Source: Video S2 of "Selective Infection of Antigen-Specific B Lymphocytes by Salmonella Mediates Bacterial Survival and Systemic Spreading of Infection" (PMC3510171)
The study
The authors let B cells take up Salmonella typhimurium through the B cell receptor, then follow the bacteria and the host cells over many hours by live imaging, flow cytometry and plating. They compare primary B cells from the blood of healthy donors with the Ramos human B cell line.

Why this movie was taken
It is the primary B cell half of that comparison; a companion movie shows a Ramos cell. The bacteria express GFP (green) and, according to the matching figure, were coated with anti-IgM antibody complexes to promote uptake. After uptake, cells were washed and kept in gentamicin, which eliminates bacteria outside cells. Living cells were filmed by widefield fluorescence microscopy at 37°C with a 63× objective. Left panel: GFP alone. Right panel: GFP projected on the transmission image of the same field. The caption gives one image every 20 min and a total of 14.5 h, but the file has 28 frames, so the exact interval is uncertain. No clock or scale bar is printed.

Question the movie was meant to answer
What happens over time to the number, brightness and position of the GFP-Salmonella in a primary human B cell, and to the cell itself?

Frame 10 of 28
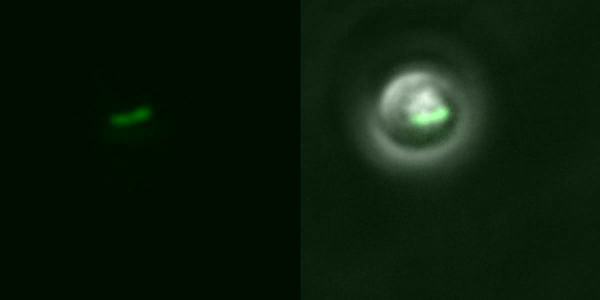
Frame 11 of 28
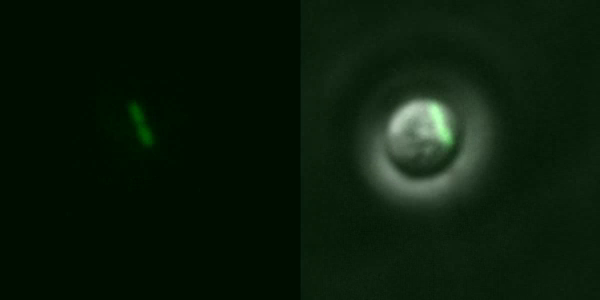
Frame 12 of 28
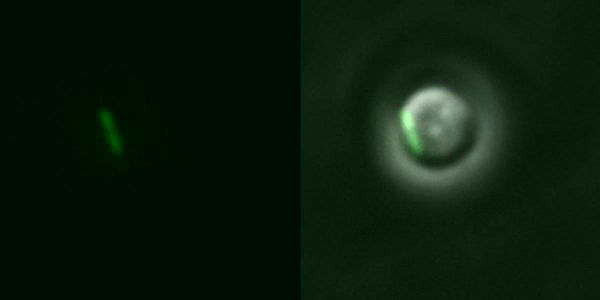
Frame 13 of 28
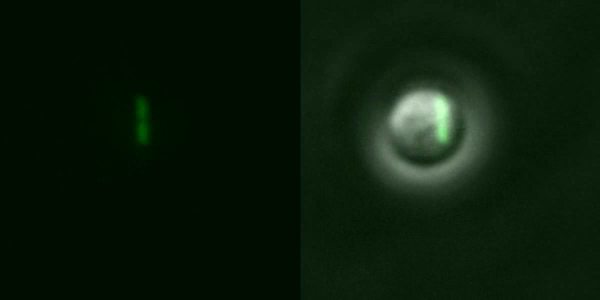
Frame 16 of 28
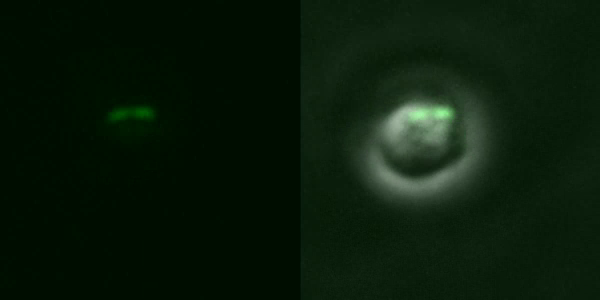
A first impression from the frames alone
Slow lengthening of the pair without a third body, even when comparable marginal positions are matched. Seen: the pair is about half the host's diameter early and nearly two-thirds late; most of the increase accumulates from about frame 8 to frame 24, with a dip around frames 17-19. In frames 4-7 the pair already lay tangentially near the margin, yet was clearly shorter than when it lay there in frames 21-28. Reaching the margin therefore does not by itself explain the increase, although tilt is still not measured. Earlier notes estimate about constant total GFP with a lower peak. Inference: slow elongation with blocked septation or separation and little net GFP synthesis, as envelope, DNA or vacuolar stress could cause. Division arrest with filament-like Salmonella is known in other host cells; here the change is modest and is not a filament.

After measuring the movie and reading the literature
Linked Salmonella pair lengthens without dividing
In the only primary human B cell shown in this movie, one linked pair of Salmonella described as not growing looks about 1.4 to 1.5 times longer after roughly 14 hours, with little change in total green signal and no third bacterium; a changing tilt is unlikely but not excluded.

The paper concludes that Salmonella taken up by primary human B cells stays alive but does not multiply, and this movie carries that message: two bacteria at the start, two at the end. What it cannot tell us comes first. There is one pair in one cell, one focal plane, no killed-bacteria control and no envelope label, and none of the five other movies gives a measurable repeat.

Within that limit the first reader's observation holds. The pair measures 33.6±1.5 px in frames 1-7 and 47.9±1.0 px in frames 21-28, with all seven early frames below all eight late ones; a two-lobe fit gives a 1.54-fold rise shared by both halves. Width is unchanged. Most of the rise falls in frames 7-14, with a plateau after 21. Early pairs are shorter than late ones at similar distances from the host centre.

Could the pair merely have tilted flat? A simulated late pair tilted about 40 degrees would look as short as the early one, but would be about 16% broader and no brighter at its peak. The early pair is neither broader nor dimmer: its amplitude is 1.5 times the late value, as expected of a truly shorter rod. The dip at frames 17-19 does look like tilt, broader and not brighter. Against this, the dip at frame 10 is brighter and not broader, so width catches only one of two dips, and the early midline notch and gap are shifted part-way toward tilt. Some early shortening may therefore be tilt. Limited true elongation stands at about 70%, tilt at 17%, refilling of the poles by GFP at 8%.

The mechanism is untested. From the printed scale bar each body goes from about 2.1 to 2.9 um, ordinary for this species. Neither doubled, so the missing third body needs no blocked septum. Total GFP is flat by one measure and up about 18% by another, so "no net synthesis" is also unproven. Antibiotics in the medium might contribute.

The text passages and captions read never mention length. Figure 2A prints this cell, visibly longer at 12 h, labelled only "2"; its times imply about 30 min per frame, not 20. The nearest opened paper reports non-replicating Salmonella in mouse B cells without length, and known elongation without division is far longer and mutant or drug driven. What is left is a modest single case: one pair that probably grew part-way and stopped. Three-dimensional length in many cells, with killed bacteria as a control, would settle it.

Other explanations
1. Changing tilt of a constant-length pair, about 17%. For: dips at frames 10 and 17-18, shallower early notch and smaller gap, frame 10 missed by the width test. Against: early frames not broader, amplitude higher than the tilt simulation allows, 7 of 7 early frames short in several orientations. The simulation rests on an assumed defocus strength; a general late defocus could hide part of the width difference.
2. GFP-filled cytoplasm re-expanding in an unchanged envelope, about 8%. For: burst then plateau, near-constant total. Against: no direct evidence. Not testable without an envelope label.
3. True elongation with an active division or separation block, about 10% and counted inside the 70%. The medium lists p/s and gentamicin; penicillins target septum synthesis (established knowledge). Against: normal size, no doubling, and the one Ramos movie shows multiplication.
4. Blur, scaling or threshold artefact, about 3%: constant width, unsaturated pair.
5. Pair bound outside the cell: it would not itself cause lengthening. It stays with the cell in 28 of 28 frames, but the movie alone cannot prove it is inside.

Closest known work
Nearest, PMC12130668 (opened, Results read): mouse splenic B cells; fluorescence dilution shows mostly viable non-replicating Salmonella to 25 h and a replicating subset at 50 h. Same: viable Salmonella rarely divide in B cells. Differs: flow cytometry of recovered bacteria, no length or time-lapse in what was read. Left as new: one followed pair that lengthens part-way and then stops.
PMC3510171 (source, opened): same cell; number and viability, not length.
PMC12345169 (opened in passages): ribosome-deficient or antibiotic-treated Salmonella filament in macrophages or acid medium, median five times the roughly 2 um wild type. Same: elongation without division. Differs: much longer, mutant or drug dependent.
PMC5736910 (opened in passages): acid-specific septum synthase allows division in phagosomes. Differs: genetic, not B cells.
PMC8815878 and PMC8115778 (abstracts only, not opened): non-proliferating or dormant Salmonella in fibroblasts and epithelial cells.

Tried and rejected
Blur or threshold as cause: width constant. Steady exponential growth: the fitted doubling of 38-46 frames hides a burst in 7-14 and a plateau. My first view that intensity cannot separate tilt from growth was withdrawn: with defocus included, tilt does not raise peak per total light. My first statement of no trend in aperture total was also corrected: it rises about 18%. Width as a complete tilt test: it missed the frame 10 dip. Host size by Hough circles jumped between 28 and 40 px and was not used. S3, S4 and S5 as repeats: bodies small, end-on or clumped. The a check simulation assumed 0.102 um/px; a check is in pixels and does not. Three literature searches gave no B-cell length data.

